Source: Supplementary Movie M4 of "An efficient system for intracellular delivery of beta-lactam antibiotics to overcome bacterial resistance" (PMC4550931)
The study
The authors attach penicillin G to short terpene chains (geranyl or farnesyl), with or without an environmentally-sensitive bond. The conjugates form nanoparticles in water, which are tested on cultured macrophages and on Staphylococcus aureus.

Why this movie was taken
It is part of the time-lapse confocal study of how living cells and nanoparticles interact. The cells are RAW 264.7 mouse macrophages, with no infection described for this experiment. A title card says they were given FaPenG nanoparticles (farnesyl-penicillin G, without the sensitive bond) and filmed after 5 h. Green is BODIPY FL C12 cholesteryl ester, a dye mixed into the nanoparticles at 0.5%; it reports the dye, not penicillin itself. Grey is the transmitted-light view of the cells. There is a single panel, taken with a 63x objective at 37 °C. Scale bar 20 µm. The frame interval and total duration are not given, and no clock is seen in the frames.

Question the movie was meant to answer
How is the green fluorescence distributed relative to the macrophages at this stage of incubation, and does it change during filming?

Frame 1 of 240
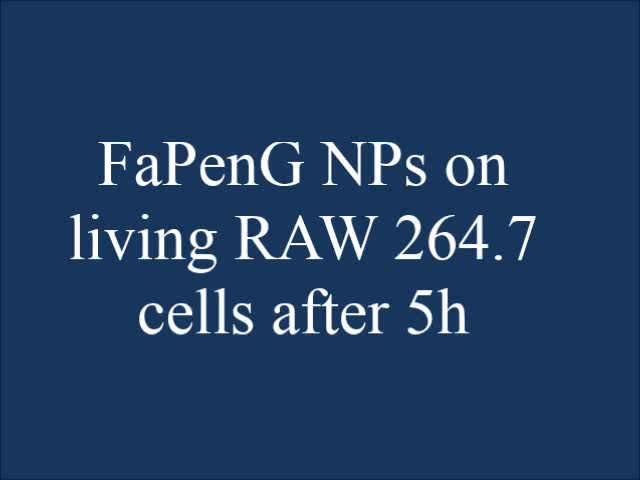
RAW 264.7 macrophages are professional engulfing cells: their actin-driven surface ruffles and folds inward, and known uptake routes (phagocytosis, macropinocytosis, clathrin-dependent endocytosis) carry captured particles into endosomes that mature and fuse with acidic, enzyme-rich lysosomes. These cells have been given FaPenG nanoparticles, in which penicillin G is joined to a greasy farnesyl chain so that the conjugate self-assembles in water. Penicillin alone enters mammalian cells poorly, so endocytosis of such particles could carry it toward compartments where bacteria such as *S. aureus* can shelter, although no infection is described here and this conjugate lacks the environmentally sensitive bond.

The tracer is BODIPY cholesteryl ester, a very hydrophobic lipid. Bright puncta inside the cells would fit particles held in endosomes or lysosomes, a rim would suggest surface binding, and diffuse or droplet-like signal could mean that the dye has passed into membranes or lipid stores. None of these would locate penicillin itself.

The title card shows no cells, so their state cannot yet be judged; it says only that they are living and filmed after 5 h. That is ample time for endocytosis in macrophages generally, so much of the uptake has probably already occurred, but the coming frames must show it.

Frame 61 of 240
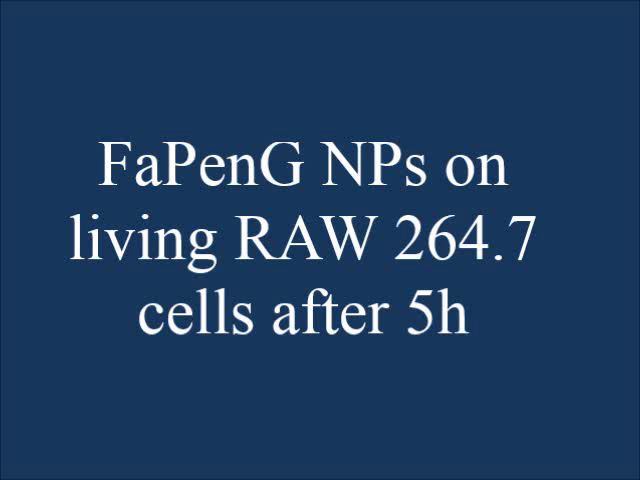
The macrophages are still out of view: the title card has held unchanged, so this interval gives no evidence about where the BODIPY cholesteryl ester sits or whether it is moving. Nor does the wait count as biological time, since the card is only an introduction and the cells' 5 h of exposure to FaPenG nanoparticles lies before the first real image.

That timing does shape what the first cell image can tell us. It will be a snapshot of accumulated dye, the balance of uptake, trafficking and any loss, so signal inside the cells could not by itself reveal the entry route or when entry happened. Only changes during filming, such as puncta moving or appearing, could speak to ongoing traffic.

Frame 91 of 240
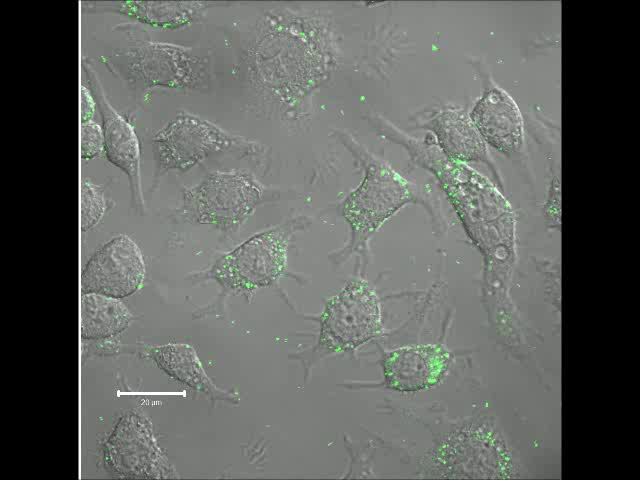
After 5 h with the nanoparticles, the macrophages hold the BODIPY cholesteryl ester mostly as separate puncta in the cytoplasm around dye-poor nuclei, as expected if endocytosed material is packaged in endosomes and lysosomes. Dye that had leaked freely into membranes should instead give a more continuous glow. Lipid droplets storing transferred dye could also look punctate, however, and spots along the cell margins may be particles still attached to the surface.

Loading is uneven: one compact cell is packed with signal, mostly on one side of its nucleus, while some neighbours carry only a few spots. This probably reflects differences in engulfing activity or local particle supply. Large clear vacuoles in the elongated cell lack obvious dye inside, so not every compartment carries it. Puncta also lie between cells, so particles or aggregates apparently remain outside. The cells are spread with long processes and show no widespread rounding or blebbing, but this first view cannot yet show traffic.

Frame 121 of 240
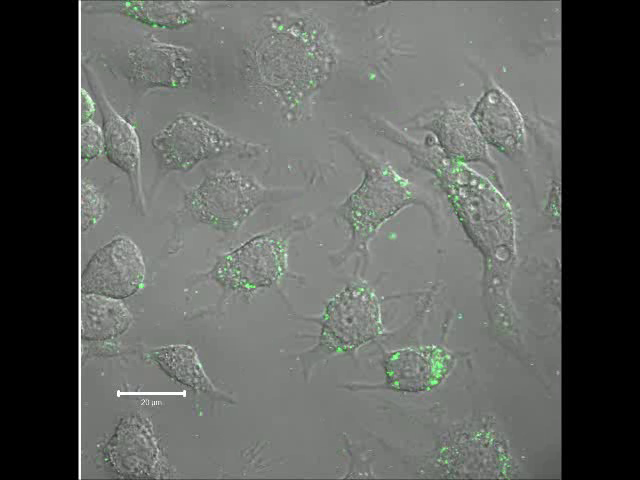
The macrophages keep their dye in place while particles outside them drift freely, so this interval separates two pools. Spots between the cells appear, vanish and turn up elsewhere from image to image, as expected for particles or small aggregates carried by Brownian motion or flow through the thin focal plane. The puncta within cells instead stay with their own cell and keep the same broad pattern around the nucleus. The heavily loaded compact cell keeps its one-sided cluster, and its lightly loaded neighbours stay light.

That confinement supports retention in cytoplasmic compartments, probably endosomes or lysosomes, although lipid droplets would be held in place too. The signal drifts down slightly in most loaded cells rather than up, so no net gain is seen. In the elongated cell a second clear vacuole becomes distinct beside the large one, a first sign that its fluid compartments are changing, while a separate round vacuole at the base of its long process stays as it was. The drifting particles show that a supply for uptake remains after 5 h, but no particle can be followed into a cell. The cells remain spread and largely stationary.

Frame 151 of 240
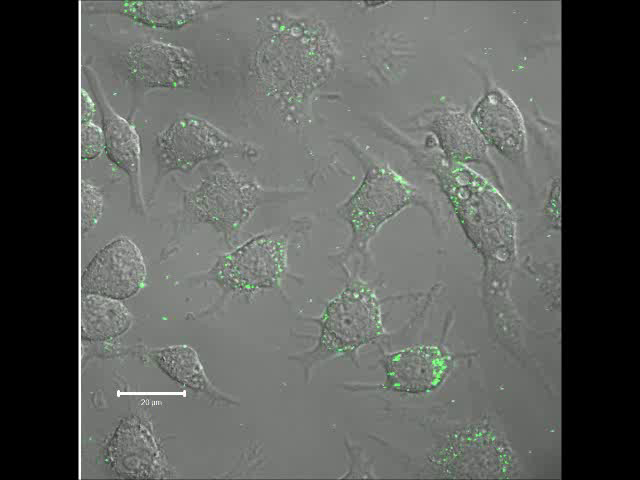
The macrophages are actively remodelling their internal compartments while keeping most of their dye, so the puncta belong to living, moving cytoplasm. In the elongated cell, the second clear vacuole rounds up beside the first until the two look similar in size, each about 3 to 4 µm across. Known macropinosome or endosome fusion and swelling could do this, as could a vacuole moving into the focal plane. Puncta crowd beside these vacuoles but their interiors still lack obvious dye, so the dye-bearing compartments remain mostly distinct from them. Dye begins to collect at the cell margin next to the vacuoles, perhaps vesicles gathering there.

The same cell's long process loses its faint dye signal, yet the granules seen there in transmitted light stay almost where they were. That favours loss of visible fluorescence, probably bleaching of a weak signal, over transport back toward the body. The heavily loaded compact cell keeps its dense cluster beside the nucleus, its puncta only rearranging locally. Particles outside still come and go, with no capture seen and no general rise in cell loading, so any net uptake is slow over this interval.

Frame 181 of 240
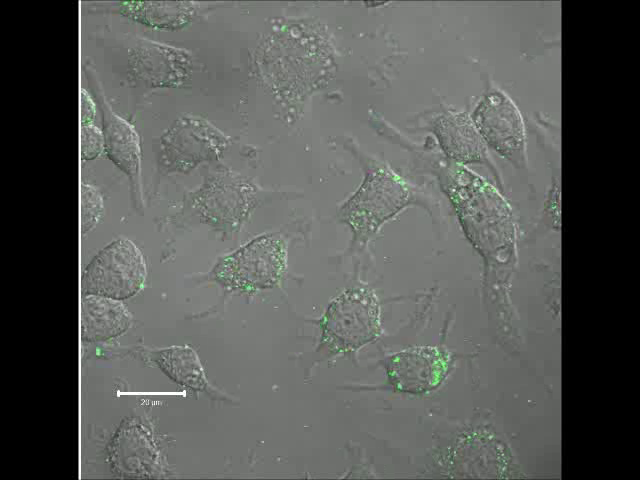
The elongated macrophage gathers dye-bearing vesicles into a bright cluster at its margin, beside its vacuoles. This patch brightens while dye elsewhere in the cell weakens, so vesicles probably move together there; a change in focal plane is a weaker alternative because neighbouring structures stay sharp. Its two prominent vacuoles both persist, the second looking smaller. Macropinosomes in macrophages shrink by losing ions and water [PMC9203271], which could explain that, as could a vacuole turning through the focal plane. The lumens still show no clear filling, and the round vacuole at the base of the long process is unchanged.

Most other cells lose visible dye. The angular cell keeps patches at opposite ends but loses puncta between them, so this is fading rather than gathering. The large vacuolated cell also dims while its vacuoles stay sharp, which argues for bleaching or dye loss over defocus; the transmitted light also falls slightly. The compact cell retains its one-sided load.

At the end a bright aggregate appears against the rounded pair at the field's edge, close to a fine process. Whether it has bound cannot yet be told. No entry is seen.

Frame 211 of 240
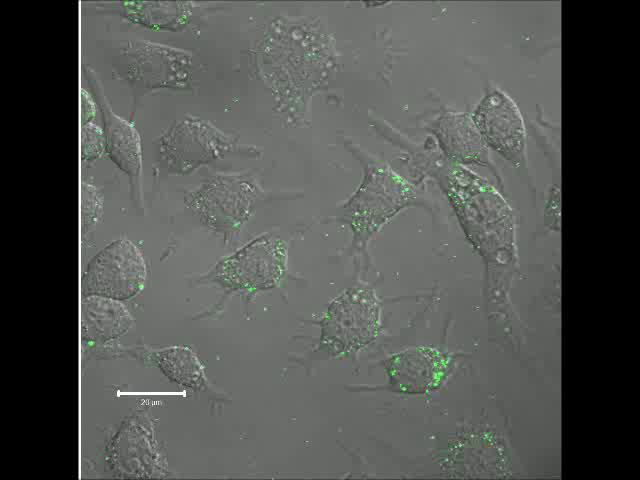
The macrophages keep their dye in the same places while the visible signal continues to fade and individual vesicles keep shuffling. The compact cell still carries its dense cluster on one side of the nucleus. The angular cell keeps puncta at both ends, though one patch loosens into separate spots, as expected if vesicles jostle or move short distances within a confined region.

In the elongated cell, the margin cluster peaks early in the interval and then weakens, so that gathering of vesicles is reversible. One rounded vacuole persists, as does the one at the base of the process, but the vacuole that had looked smaller can no longer be made out, and small dye spots lie where it was. It may have shrunk, fused or left the focal plane; the remaining lumens do not visibly fill.

The large vacuolated cell keeps dimming, losing its brightest spot, while its vacuoles remain sharp. Defocus is therefore a poor explanation, and bleaching or dye loss a better one. Particles between cells show no increase. Near the rounded pair, a bright aggregate leaves and returns within the view, then holds position against one cell for the last few images, so it has probably been caught on the surface. Engulfment is not seen.

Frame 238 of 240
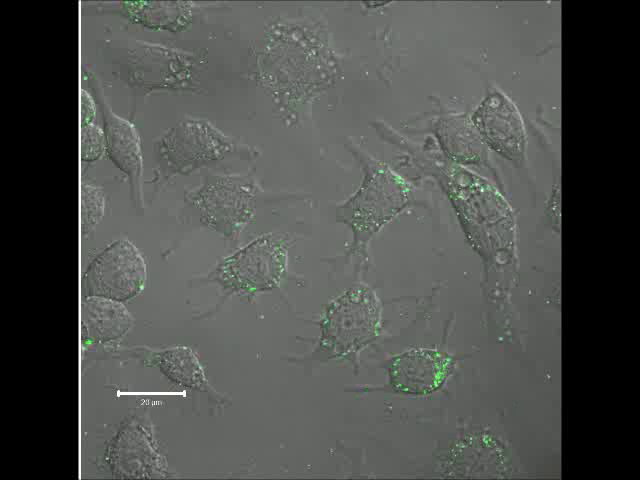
The macrophages end filming with their dye still in discrete cytoplasmic puncta and in much the same places, but with clearly less visible signal than at the start. Averaged over the loaded cells, it is lower by about a quarter to two-fifths, while the transmitted light falls by about a fifth. Bleaching and weaker illumination can explain much of this, so release of dye is not shown, and a small uptake could be hidden. The compact cell keeps its dense cluster beside the nucleus and a sparser arc around the rest. The angular cell still holds puncta at both ends. This fits cargo kept in late endosomes or lysosomes, which commonly gather near the nucleus, though lipid droplets remain possible.

In the elongated cell, the margin cluster has dispersed, while the rounded vacuole among the puncta and the one at the base of the process persist without visibly filling. A spot near the tip of the process appears only in the last image, so it may be a passing particle.

The bright aggregate stays against one of the rounded pair and becomes brighter, as if held on the surface and perhaps joined by more material; another passes close by. No entry is resolved, so most uptake probably preceded filming. The dye's pattern does not show whether penicillin was freed.

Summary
RAW 264.7 macrophages take up particles by endocytosis and generally route them to endosomes and lysosomes. Here the dye's accumulation was already established when the cells appeared, after 5 h with FaPenG nanoparticles; the title card lasts through frame 90. The frame interval is unknown, so no rates can be given.

At frame 91, the macrophages held BODIPY cholesteryl ester as discrete puncta around dye-poor nuclei, with very unequal loads between neighbours. From frames 91 to 238, the compact cell kept its dense one-sided cluster and the angular cell kept puncta at both ends. The elongated cell gathered dye into a cluster at its margin that roughly doubled in signal between frames 121 and 187 and dispersed by 223. A second clear vacuole rounded up beside the first by frame 151 and was lost from view by about 199; the first, and one at the base of the long process, persisted. Visible dye declined throughout, by about a quarter to two-fifths in loaded cells. Particles between the cells drifted through the focal plane, but a bright aggregate appeared at frame 181 beside a rounded cell and was held against it from about 208 to the end. The cells stayed spread and attached, without widespread blebbing.

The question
The movie answers this partly. The dye lies mainly within the macrophages' outlines as cytoplasmic puncta, with little over nuclei, some spots at cell margins and a mobile minority between cells (frames 91, 151, 181 and 238). During filming the pattern persists but the signal falls steadily, most obviously in the large vacuolated cell, which does not recover. Cell structures stay sharp there, so defocus is unlikely. Transmitted light falls by about a fifth, so illumination may contribute. The companion confocal movies also lose dye signal, including one at 2 h whose transmitted light rises and another where it stays nearly level for most of the recording, so bleaching is the likeliest main cause, though dye loss is not excluded. Fading could also mask slow uptake. In the companion FaPenG movie at 2 h, cells carry fewer bright puncta, which fits accumulation between 2 and 5 h, but different fields and display settings prevent a firm comparison. Single-plane images without organelle markers cannot identify the compartments, separate every surface particle from internal cargo, or show where penicillin is.

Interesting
1. Neighbouring macrophages differ strongly and persistently in load: the compact cell is packed while the rounded pair beside the field's edge is nearly empty. Differences in endocytic activity, cell-cycle stage or particle supply could explain this. The difference is clear, its cause is a guess. Measuring whole-cell dye alongside a fluid-uptake tracer and a cell-cycle reporter would test it.

2. The elongated cell's margin cluster brightens and disperses while dye elsewhere fades, beside vacuoles that remodel without visibly filling. Vesicle gathering is the likeliest reading of the cluster. The vacuoles could be macropinosomes, which shrink in macrophages as ions and water leave [PMC9203271], though dye confined to their membranes could be missed. I am moderately confident of both. Dextran pulses, Rab and LAMP1 markers, z-stacks and untreated controls would help.

3. The rounded pair shows two possible stages of surface binding. One cell keeps a single spot at its margin throughout, slowly fading; the other holds a newly arrived aggregate that stays bright. Either could be bound but not engulfed, and the old spot could be a peripheral vesicle. The arrival and persistence are fairly certain, although the aggregate moves near the field's edge before settling and may not be one object throughout. A membrane label, z-stacks and an impermeant quencher would test location.

